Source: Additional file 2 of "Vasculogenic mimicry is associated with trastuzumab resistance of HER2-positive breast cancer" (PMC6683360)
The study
The authors ask whether HER2-positive breast cancer cells change their phenotype under trastuzumab, including whether they take on features of blood vessel cells, and they test small molecule inhibitors on this behaviour in culture.

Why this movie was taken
It is the vehicle (DMSO) control for a companion movie of cells treated with 4 µM salinomycin. The cells are MDA-MB-361, a human HER2-positive breast cancer line with primary resistance to trastuzumab. They were precultured for 2 h without salinomycin, detached, and seeded in a Matrigel-coated 35-mm dish in complete EBM-2 medium, which contains EGF, FGF2, IGF1 and VEGF. This set-up is used to test whether cells arrange into tube-like structures; the paper defines a tube as a linear sequence of cells linking two nodes. Single panel, phase contrast, no fluorescent marker. Imaging began 15 min after seeding, one frame every 2 min 30 s, up to 14 h. No clock or scale bar is visible in the frames supplied.

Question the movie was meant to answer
How do the cells' arrangement, shape and movement on Matrigel change over time, if at all, without the drug?

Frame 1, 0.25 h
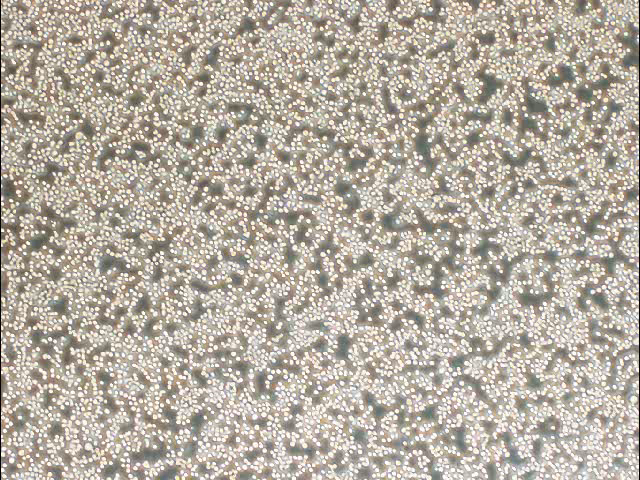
The cells are MDA-MB-361, epithelial-type breast cancer cells driven by HER2 and resistant to trastuzumab from the outset, lying on Matrigel, a soft basement-membrane gel rich in laminin and collagen IV. Cells normally grip such a matrix through integrins, build actomyosin tension and pull on both the gel and their neighbours, while cadherins hold them together. Endothelial cells on Matrigel use this traction to gather into cords and nodes within hours, and some aggressive tumour cells do the same, which is called vasculogenic mimicry. EGF, FGF2, IGF1 and VEGF in the medium favour survival and motility. With only vehicle present, the movie tests whether these cells organise themselves this way, giving the baseline for salinomycin.

At 15 min the cells have settled but have barely engaged the matrix: nearly all are round and strongly refractile, as expected after detachment has collapsed their adhesions and cortical tension has rounded them up. They form a dense, almost even carpet, broken by small, irregular cell-free patches. Short rows border some patches, but no cords link distinct nodes, so these probably reflect uneven settling and early clumping rather than tubes. Whether the patches enlarge as cells pull together will be the first sign of active rearrangement.

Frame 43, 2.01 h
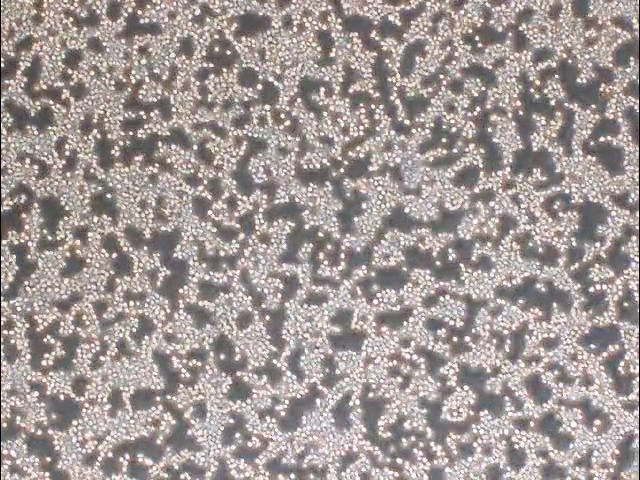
The cells are drawing together: small gaps in the carpet widen and merge into larger cell-free areas, which grow from about 3–4% to 17% of the field, while the cells between them form a continuous, irregular mesh. This meets the test set at 15 min. The coarsening is gradual across the whole field and continues long after the cells have landed, so settling alone is unlikely, although late settling may still contribute this early. Gathering is the likeliest cause, but the spacing between visible neighbours does not measurably tighten and about a quarter of the bright cell outlines can no longer be resolved, so stacking, fading of the bright rims and some cell loss remain possible.

Within the dense regions many cells have lost some of their bright rim and press closely together, suggesting that they are flattening or forming broader contacts; many bordering the gaps remain round and refractile. New integrin grip on laminin, cadherin contacts and actomyosin pulling probably drive this together, but the movie cannot separate cells crawling toward each other from cells dragging the soft gel inward.

The bridges are mostly broad and several cells wide, without the long, thin extensions typical of endothelial cells. This is an early network, and clear tubes linking distinct nodes have yet to appear.

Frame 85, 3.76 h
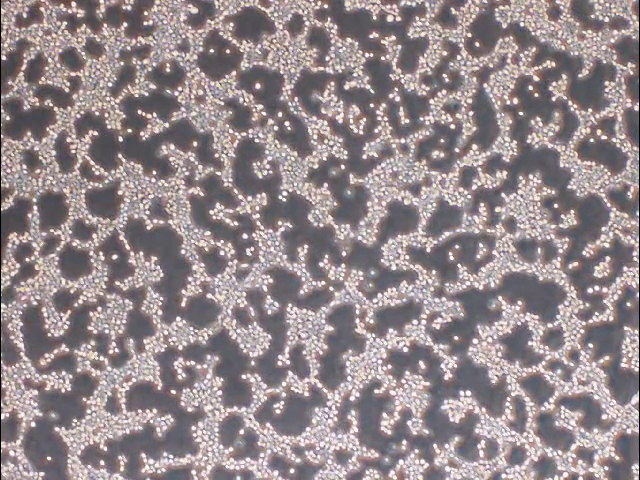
The cells are now pulling the mesh into a true network: dense clusters act as nodes, and some of the bridges between them have thinned to strands one to a few cells wide. These are the first candidates for tubes as the paper defines them, though many links remain broad. Cell-free areas keep widening as neighbouring gaps merge where bridges thin and part, rising from about 17% of the field at 2 h to about 30% now, at a roughly steady 6–8% of the field per hour.

Cells along many gaps line up in smooth, curved rims, as expected if cadherin-linked neighbours share actomyosin tension; strands that cannot bear it probably give way, and their cells retract into the nearest cluster. A few single cells stranded inside gaps stay round and almost stationary while the mesh withdraws around them, suggesting that contact with neighbours drives gathering more than solitary crawling does, although gel dragging remains possible. Most cells are still rounded, so the strands are rows of adherent cells rather than elongated, endothelial-like ones.

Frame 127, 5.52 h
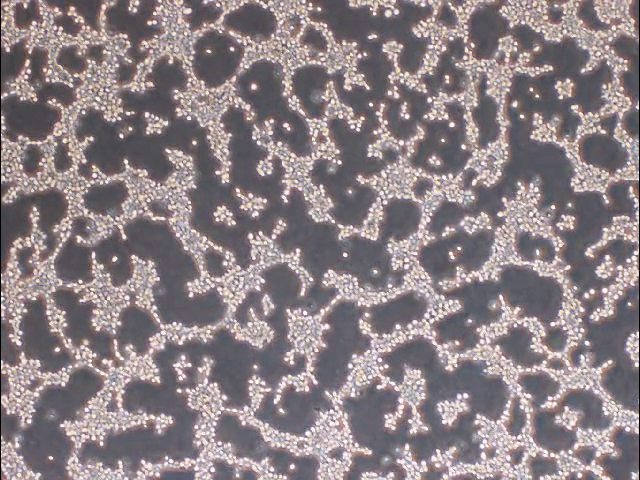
The cells are now sorting the mesh into links that last and links that fail. Some strands have narrowed to one or a few cells wide yet still join dense nodes around rounded, smooth-edged gaps, so more of them fit the paper's definition of a tube. Elsewhere bridges part, neighbouring gaps merge, and the cells left between them draw into compact, detached islands or blunt side branches. This is gradual, and many larger nodes stay recognisable, so the cells are refining an existing framework.

Cohesion and shared actomyosin tension probably explain both outcomes: a strand anchored at both ends can be held taut, whereas a group that loses its anchors rounds up to maximise cell contacts. Several single cells inside gaps have hardly moved while the surrounding rims shifted, which argues against large-scale gel dragging there, although balanced pulls could hide it. Individual cells remain mostly rounded, so the network is still built by rearranging cells, with little visible elongation.

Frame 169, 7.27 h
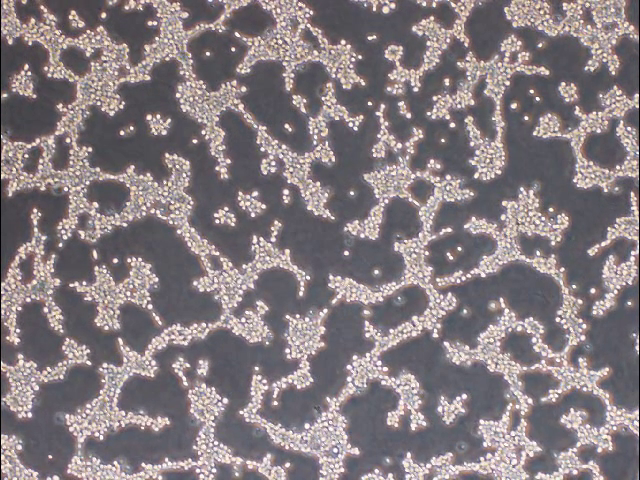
The cells are now losing links faster than they visibly make them, so the network is opening into branched segments and separate clusters. A node in the left half of the field has broken its connections on several sides and kept blunt spurs, and one of two parallel strands holding a cluster has parted, leaving that cluster compacted at the end of the survivor. Many strands now end freely, so fewer meet the paper's two-node definition of a tube, although several one to a few cells wide still do. Breaks accumulate steadily.

This fits cohesion and cortical tension drawing unanchored cells back into the nearest mass, probably because the strands hold too few contacts to carry the load. Piling up within clusters is possible but cannot be resolved here. Small islands and stranded single cells stay almost in place, so gathering seems local and contact-dependent, without long-range attraction. The cells remain rounded, with no clear elongation along the strands.

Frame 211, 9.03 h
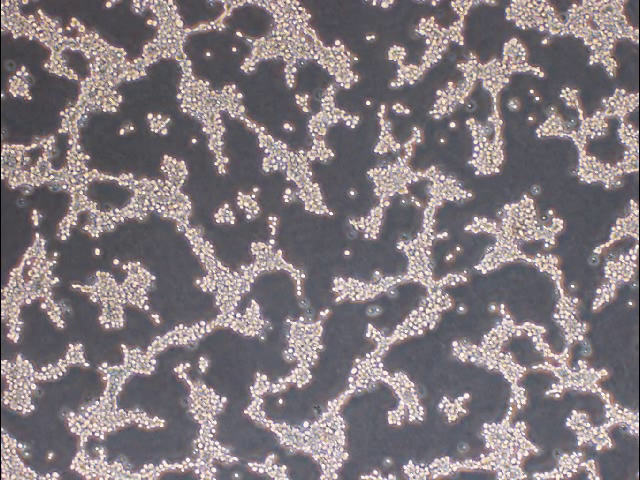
The network is now settling: most nodes and many strands hold their layout, and cell-free area grows more slowly, from about 44% to 48% of the field, while tension keeps testing the weakest links. The clearest failure is the long strand between the central hub and the large branched cluster to its right. It thins gradually, loses contact at about 8.1 h and stands clearly open by 8.7 h, leaving a short stub on the hub, tipped by a teardrop-shaped cell, and a blunt end on the cluster. That sequence suggests the cells were pulled toward both anchors until too few contacts remained between them. Small pale specks appear in the break afterwards, so cell death within the strand cannot be excluded.

Cell death is visible nearby: a long-stranded round cell beside the hanging cluster suddenly breaks into a clump of bright blebs at about 8.1 h, as apoptotic cells typically do.

Free ends behave differently: the arm left by the earlier broken strand beside the hanging cluster shortens and thickens into it, probably because cohesive cells gain contacts by packing together. Loss is not entirely one-way, since a small island near the right-hand ring has been joined to it since about 7.9 h by a thin row of slightly elongated cells, perhaps by short-range crawling. Several slender strands still link nodes, so tubes persist, built mostly of rounded cells.

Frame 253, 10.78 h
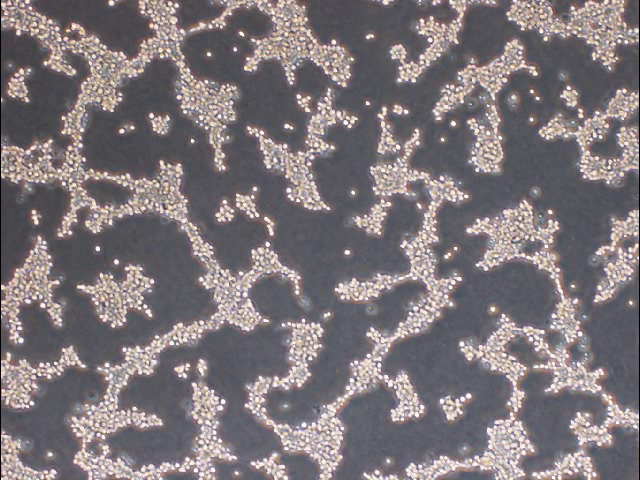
The cells are mainly tightening the network they already have: clusters compact, surviving links thin, and few new contacts form. Beside the left-central hub, a side lobe closes its cleft and merges with the main mass, while the detached cluster to its left draws in its outline. Cohesion and cortical tension probably maximise cell contacts this way.

The bridge feeding that hub from above narrows to a few cells wide but holds. So does the strand below the large branched cluster on the right, although firm anchorage cannot explain it: the branched cluster has already lost its link to the central hub, and the small mass below the strand lets go of the network beneath it by about 9.9 h. The two masses may simply hold each other, perhaps with some grip on the gel.

The weaker row between the cluster below the upper-left hubs and its diagonal neighbour parts at about 9.6–9.9 h, leaving tapered ends. The vertical cluster at lower left loses the short row to its small cap by about 10.2 h. The strand carrying the hanging cluster at upper right thins to a thread, and cells beside it fade into pale, granular bodies, so dying cells may be weakening it.

The island that had joined the right-hand ring loses contact at about 9.3–9.6 h, so that link lasted about an hour and a half. Tubes therefore persist without drug but keep thinning out, still built of mostly rounded cells.

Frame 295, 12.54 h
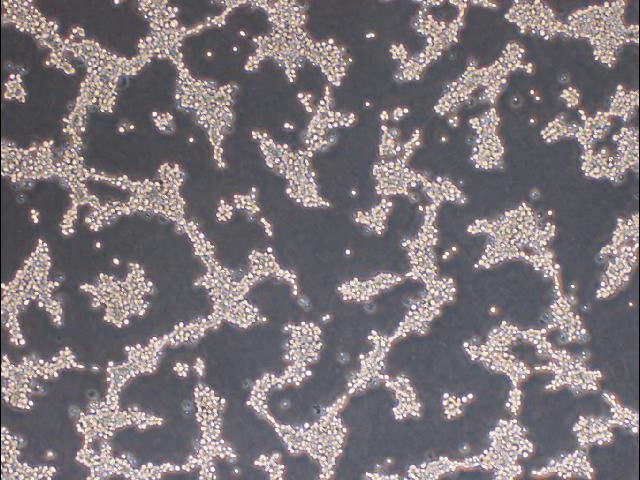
The cells are still consolidating, at a slower pace: clusters close their internal gaps while the links between them are drawn finer or lost. The ring near the right edge gradually fills much of its opening, and the two lobes of the cluster below it draw together into a compact, oblong mass. This is what cohesive cells under cortical tension would do as they maximise contacts; no division or cell influx is needed to explain it.

The last strand carrying the hanging cluster at upper right parts at about 11 h, leaving a gap of about one cell diameter between tapered ends. The strand below the large branched cluster narrows to about one cell wide with a straight, smooth edge, as if pulled taut, yet still holds. One or two of its cells may be stretched, a hint of load-bearing that does not amount to endothelial-like elongation. The side arm left of the central trunk keeps only a slender neck.

Cell death now touches the links. In the slim strand running from the upper-left hub toward its neighbour, one round cell breaks into small, dim pieces at about 12.2–12.5 h, and the stranded cell that blebbed earlier swells into a pale, dark-centred ghost at about 11.4 h, as apoptotic cells do when their membranes finally fail. Similar ghosts lie beside several clusters.

Most of the main framework persists, so without drug these cells can sustain tube-like links beyond 12 h, though few new ones form.

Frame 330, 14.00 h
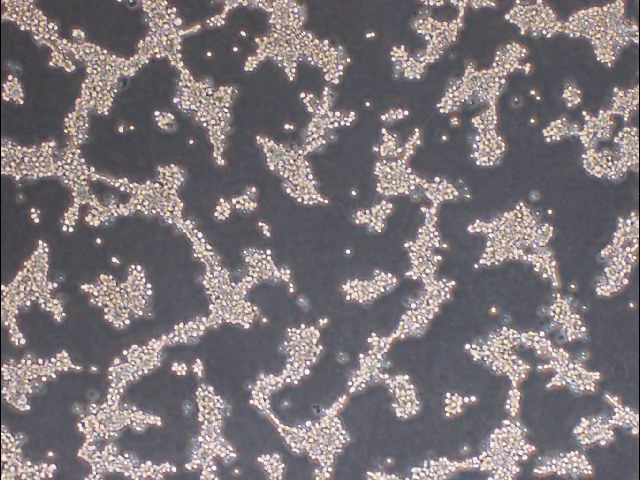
The cells end the movie still compacting, and several of the thinnest links fail while the broader framework holds. The side arm left of the central trunk loses its neck soon after 12.5 h and stands clear by about 13.1 h as a compact island, leaving a tiny spur on the trunk. The row linking the lower-left network to the neighbouring vertical cluster opens over the same period. The taut, one-cell-wide strand below the large branched cluster parts at about 13.1–13.4 h and leaves a gap of about one cell diameter. The slim strand from the upper-left hub loses continuity after about 13.1 h, just where one of its cells had broken up, so its remaining stretched-looking cells now form a stub. Another cell, at the rim of the lower-left network, blebs at about 12.7 h, so death as well as tension may cut thin links.

One link is remade: the diagonal cluster at upper right and the hanging mass below it, separated at about 11 h, grow toward each other and rejoin through a narrow neck by about 13.7 h. Contacts can therefore re-form across about one cell diameter.

Without salinomycin, then, these cells gather within hours into a tube-bearing network that slowly coarsens into about thirty separate groups, some still joined internally by bridges at 14 h. Most cells remain round. Phase contrast cannot show lumens or endothelial markers, so this demonstrates arrangement, not vascular identity.

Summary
MDA-MB-361 cells on Matrigel behave as a cohesive, contractile population. Integrin grip, cadherin contacts and actomyosin tension probably drive this, though none is labelled here. At 0.25 h the cells form a dense carpet of round, barely attached cells with small gaps. By 2 h the gaps merge. By 3.76 h the cells form a mesh of dense nodes joined by bridges, some only one to a few cells wide. Cell-free area grows from about 3–4% of the field to 17% at 2 h, 30% at 3.76 h and 44% at 7.27 h, then slows to reach 53% at 14 h.

From about 5.5 h the cells sort these links: some persist, while others thin, part and retract into the nearest cluster. By 7.27 h the mesh has opened into branched segments and islands. From 9 h change is slower. The long link to the right-hand branched cluster parts at about 8.1 h, the strand to the hanging cluster parts at about 11 h and rejoins by 13.7 h, and the side arm of the central trunk and the strand below the branched cluster fail between 12.5 and 13.4 h, while clusters compact. Some cells bleb and turn into pale ghosts from about 8 h, including one within a thin strand. At 14 h a coarser network of about thirty separate groups remains, some still joined internally by bridges.

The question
Without salinomycin, the cells change from an even carpet (0.25 h) to a mesh (3.76 h), then to a sparser network of nodes, strands and islands (7.27–14 h). Several strands meet the paper's definition of a tube, though the thinnest ones keep failing. The movie answers this clearly for arrangement. For shape the answer is partial: most cells stay round, with perhaps some stretching in taut strands, but cells inside clusters are poorly resolved. For movement it is also partial: groups gather and retract locally, but crawling cannot be separated from passive pulling. The companion salinomycin field opens almost as much in the first 2 h (about 15%) but only to about 30% by 14 h, so the later withdrawal, more than the early opening, separates the two fields. One field of each cannot establish a drug effect or variability between cultures, and neither shows lumens or vascular identity.

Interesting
1. Several single cells inside gaps, such as the pair between the upper-left hub and its neighbour, stay round and move only about one cell diameter from 3.76 to 14 h. Gathering may require cell contact, or these cells may be unhealthy; at least one such cell blebs at 8.1 h and swells into a ghost by 11.4 h. Confidence is high for the immobility, low for its cause. A viability dye, sparse seeding and beads in the gel would test this.

2. Thin strands fail even when they join two masses: the slim strand from the upper-left hub lasts from before 5.5 h until about 13 h and opens where one of its cells has broken up. Meanwhile some free-ended tails, such as the one below the upper-left hubs, barely shorten for hours. Anchored tension alone therefore explains the pattern poorly, and cell death and grip on the gel may also decide which links last. Confidence is moderate for the events, low for the mechanism. Laser cutting with recoil measured, a caspase reporter, and blebbistatin or E-cadherin blocking would test it.

3. Covered area falls greatly while cells stay mostly round, resembling a cohesive sheet dewetting from a weakly adhesive surface. Cells may pile into multilayers, but death is visible and could contribute, and resolvable cell outlines fall by more than half, which phase contrast cannot assign to stacking, fading or loss. Confidence is high for the shrinkage, low for the mechanism. Confocal imaging of labelled nuclei with a caspase reporter, and varied laminin or integrin blocking, would separate these.

